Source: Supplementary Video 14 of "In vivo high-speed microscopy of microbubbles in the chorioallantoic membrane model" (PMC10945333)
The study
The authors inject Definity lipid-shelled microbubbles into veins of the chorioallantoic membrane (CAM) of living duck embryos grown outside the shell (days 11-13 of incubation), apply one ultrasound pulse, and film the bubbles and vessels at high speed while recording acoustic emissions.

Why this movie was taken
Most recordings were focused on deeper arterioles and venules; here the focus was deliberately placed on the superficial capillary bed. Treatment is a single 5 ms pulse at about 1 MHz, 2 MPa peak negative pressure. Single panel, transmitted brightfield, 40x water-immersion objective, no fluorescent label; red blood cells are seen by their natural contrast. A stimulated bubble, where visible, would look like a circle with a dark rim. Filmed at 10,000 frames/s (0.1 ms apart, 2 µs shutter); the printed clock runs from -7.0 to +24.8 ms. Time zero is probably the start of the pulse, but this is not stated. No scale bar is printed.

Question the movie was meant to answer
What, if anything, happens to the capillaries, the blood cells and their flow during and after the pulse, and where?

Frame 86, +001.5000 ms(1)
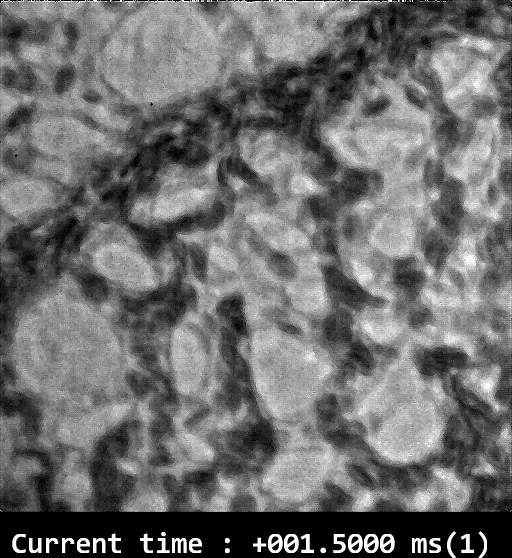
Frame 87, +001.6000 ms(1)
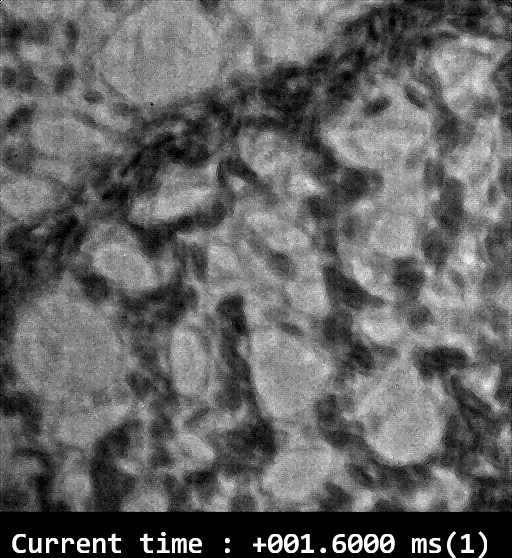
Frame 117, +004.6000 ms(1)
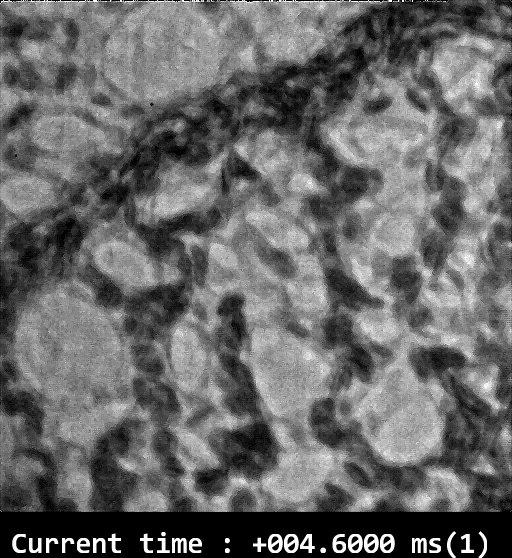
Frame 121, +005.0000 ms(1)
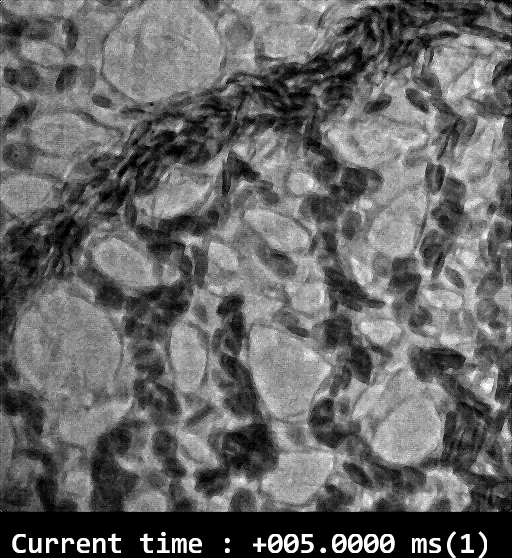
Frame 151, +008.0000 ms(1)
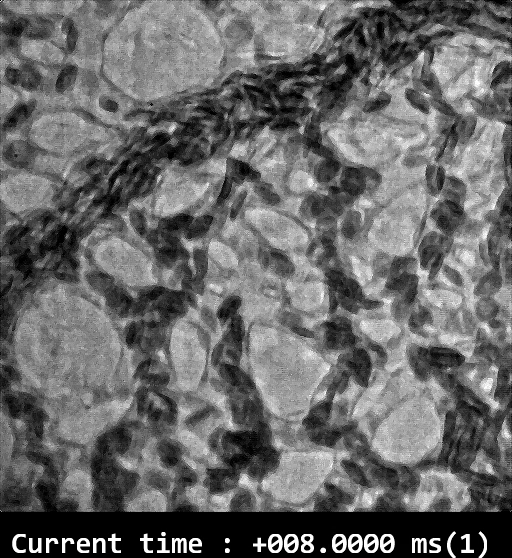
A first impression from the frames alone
Lasting deformation where the bubble activated, but little where it passed, so the bubble may have travelled over the tissue. At +0.2 ms the dark mass covers most of the lower-right island. By +5.0 ms that island again has its rounded body and oblique band, much as before the pulse, and it keeps them to +24.8 ms. The small island at the activation site loses the corner facing the junction and never regains it. A body wider than a capillary that bored through the lower-right island should leave a track, a cleft or red cells inside it, and none is seen. Inference: after leaving the channel the bubble may have slid above or below the capillary sheet, or tissue there recovered elastically while the origin was torn or held deformed by packed cells. This weakens the earlier reading of transit through tissue. Shadow position alone cannot give depth.

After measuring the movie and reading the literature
Crossed tissue recovers; exit site stays distorted
In one recording, an ultrasound-driven bubble escaped from a capillary and its shadow swept over one patch of tissue that shifted about 4-5 micrometres and largely returned within a few milliseconds, whereas the one patch beside its starting point was distorted at once and later lost visible area as blood cells gathered.

Two things cannot be settled from this movie: the bubble's depth, and whether a small tear closed out of sight. A test for tissue detail through the shadow gave only chance-level matches. The proposal that the bubble travelled over or under the capillary sheet is therefore possible but untested.

The observation itself holds, for one event. A bubble becomes active at a capillary junction as the pulse begins. Within half a millisecond its shadow crosses the upper half of one tissue island and leaves the field. After focus returns, that island's rounded lobe differs by 2-3% from its earlier shape, within the scatter of distant controls, and no cleft or red cells are seen in it. The one island at the origin is compressed by about a fifth along one axis soon after the bubble leaves, and never regains its corner.

Two findings narrow the reader's contrast. First, the crossed island was not spared at the time. It shifted 13-18 pixels, about 4-5 micrometres, up and to the right, and relaxed with time constants of 0.4-0.5 ms, during the stated 5 ms pulse. What moved it is unknown. Islands that were not crossed also moved: the angular one by 12 pixels, an oval one by 10 toward the activation site. Suction or inflow is as open as drag, and movement does not show contact. Second, deformity at the origin has two stages. Area is unchanged when the pulse ends and falls by 19% afterwards, as red cells gather at the leak. Cells may be pressing on the island or simply lying over it.

Other measurements go against a clean story. Controls scatter by up to 8%, so small strain in the lobe could be missed. Its threshold area rose 3%. The band beside it matched its old appearance less well with time. The uncrossed angular island also ended misshapen. Among the other movies, Video S4 shows a changed exit site with recovered tissue beyond it, but Video S2 shows incomplete recovery along the path: one of two testable movies.

The source shows this recording in Fig S12A with extravasation arrows, and mentions out-of-plane motion and lateral redirection by a membrane below. The parts read do not describe island strain or recoil; main-figure images were not viewed. The nearest opened paper, in brain slices, already reports escaping bubbles that displace tissue and leave lasting vessel changes, and reversible indentation is known in gels. What remains is a single in vivo case.

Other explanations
1. Bubble slid above or below the sheet (about 0.45; it can be true together with the best account). For: no cleft; lobe strain within control scatter; bubble margin 16.7-37.9 px wide in five of six profiles against 8.6-10.7 px for the island rim. Against: the sixth margin (10.6 px, frame 72) is nearly as sharp as tissue; oscillation averaged over a 2 us exposure also blurs. See-through test uninformative: core NCC in frame 73 0.32-0.46, null median 0.42, 95th percentile 0.59; outside 0.79-0.87 in the same island's lower lobe and the angular island, 0.61 at a nearby cell.
2. Passage through the island with closure (about 0.2). For: band and lobe shifted unequally, so there was transient shear. Against: no cleft or cells seen, which is weak because a gap may close.
3. Passage along an RBC-free capillary represented by the oblique band (about 0.15). For: similar direction. Against: no red cell seen using it.
4. Suction or inflow toward the bubble rather than drag (about 0.4 as a contributor). For: uncrossed islands on the left moved toward the activation site. Against: none decisive.
5. Red cells overlying the origin island's corner (about 0.3 as a contributor to late loss). Early strain argues it is not the whole account, though it was measured partly in defocused frames.
6. Drift or focus artefact (below 0.05): controls moved at most about 3.2 px and final frames are sharp.

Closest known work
Nearest opened: PMC11798480, microbubbles in rat brain-slice microvessels at 1 MHz: they leave vessels, travel tens of micrometres through parenchyma, displace tissue (up to about 0.5 um at over 5 um from the lumen) and often leave lasting vessel changes. Left as new: only the in vivo capillary-bed setting, larger shifts, and measured recoil beside an escape path, in one event.
PMC7605868 (opened): single bubble reversibly indents a hydrogel by micrometres, relaxing in about 1-2 ms; cites tunnelling in agarose and fibrin. Differs: gel, bubble stays in the channel.
PMC10945333 (source, opened): same event, no island strain in the parts read.
PMC2736761 (Caskey 2009, gel tunnelling): not openable; not used as a test.

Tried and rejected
See-through depth test: null level. Radial edge profiles: rays ran into neighbouring cells and gave missing values; only the fixed-corner intensities are kept. First threshold segmentation leaked into side spaces; replaced by tighter windows. Affine fit of the origin island at frames 314-319 is degenerate (area 0.29) and not used; its fits at 122-126 and 200 are poor (NCC 0.76). Plain patch correlation includes moving cells and is not strain. Band tracking under the shadow in frames 72-73 failed (NCC 0.14, 0.41) and is not used. Earlier wording that the bubble 'dragged' the tissue and loaded path and origin equally is withdrawn: uncrossed islands moved too, and shift is not load. The origin island lies close to the lower image edge. Not run, no calls left: affine strain of the band, affine strain in S2 and S4, analysis of S6.

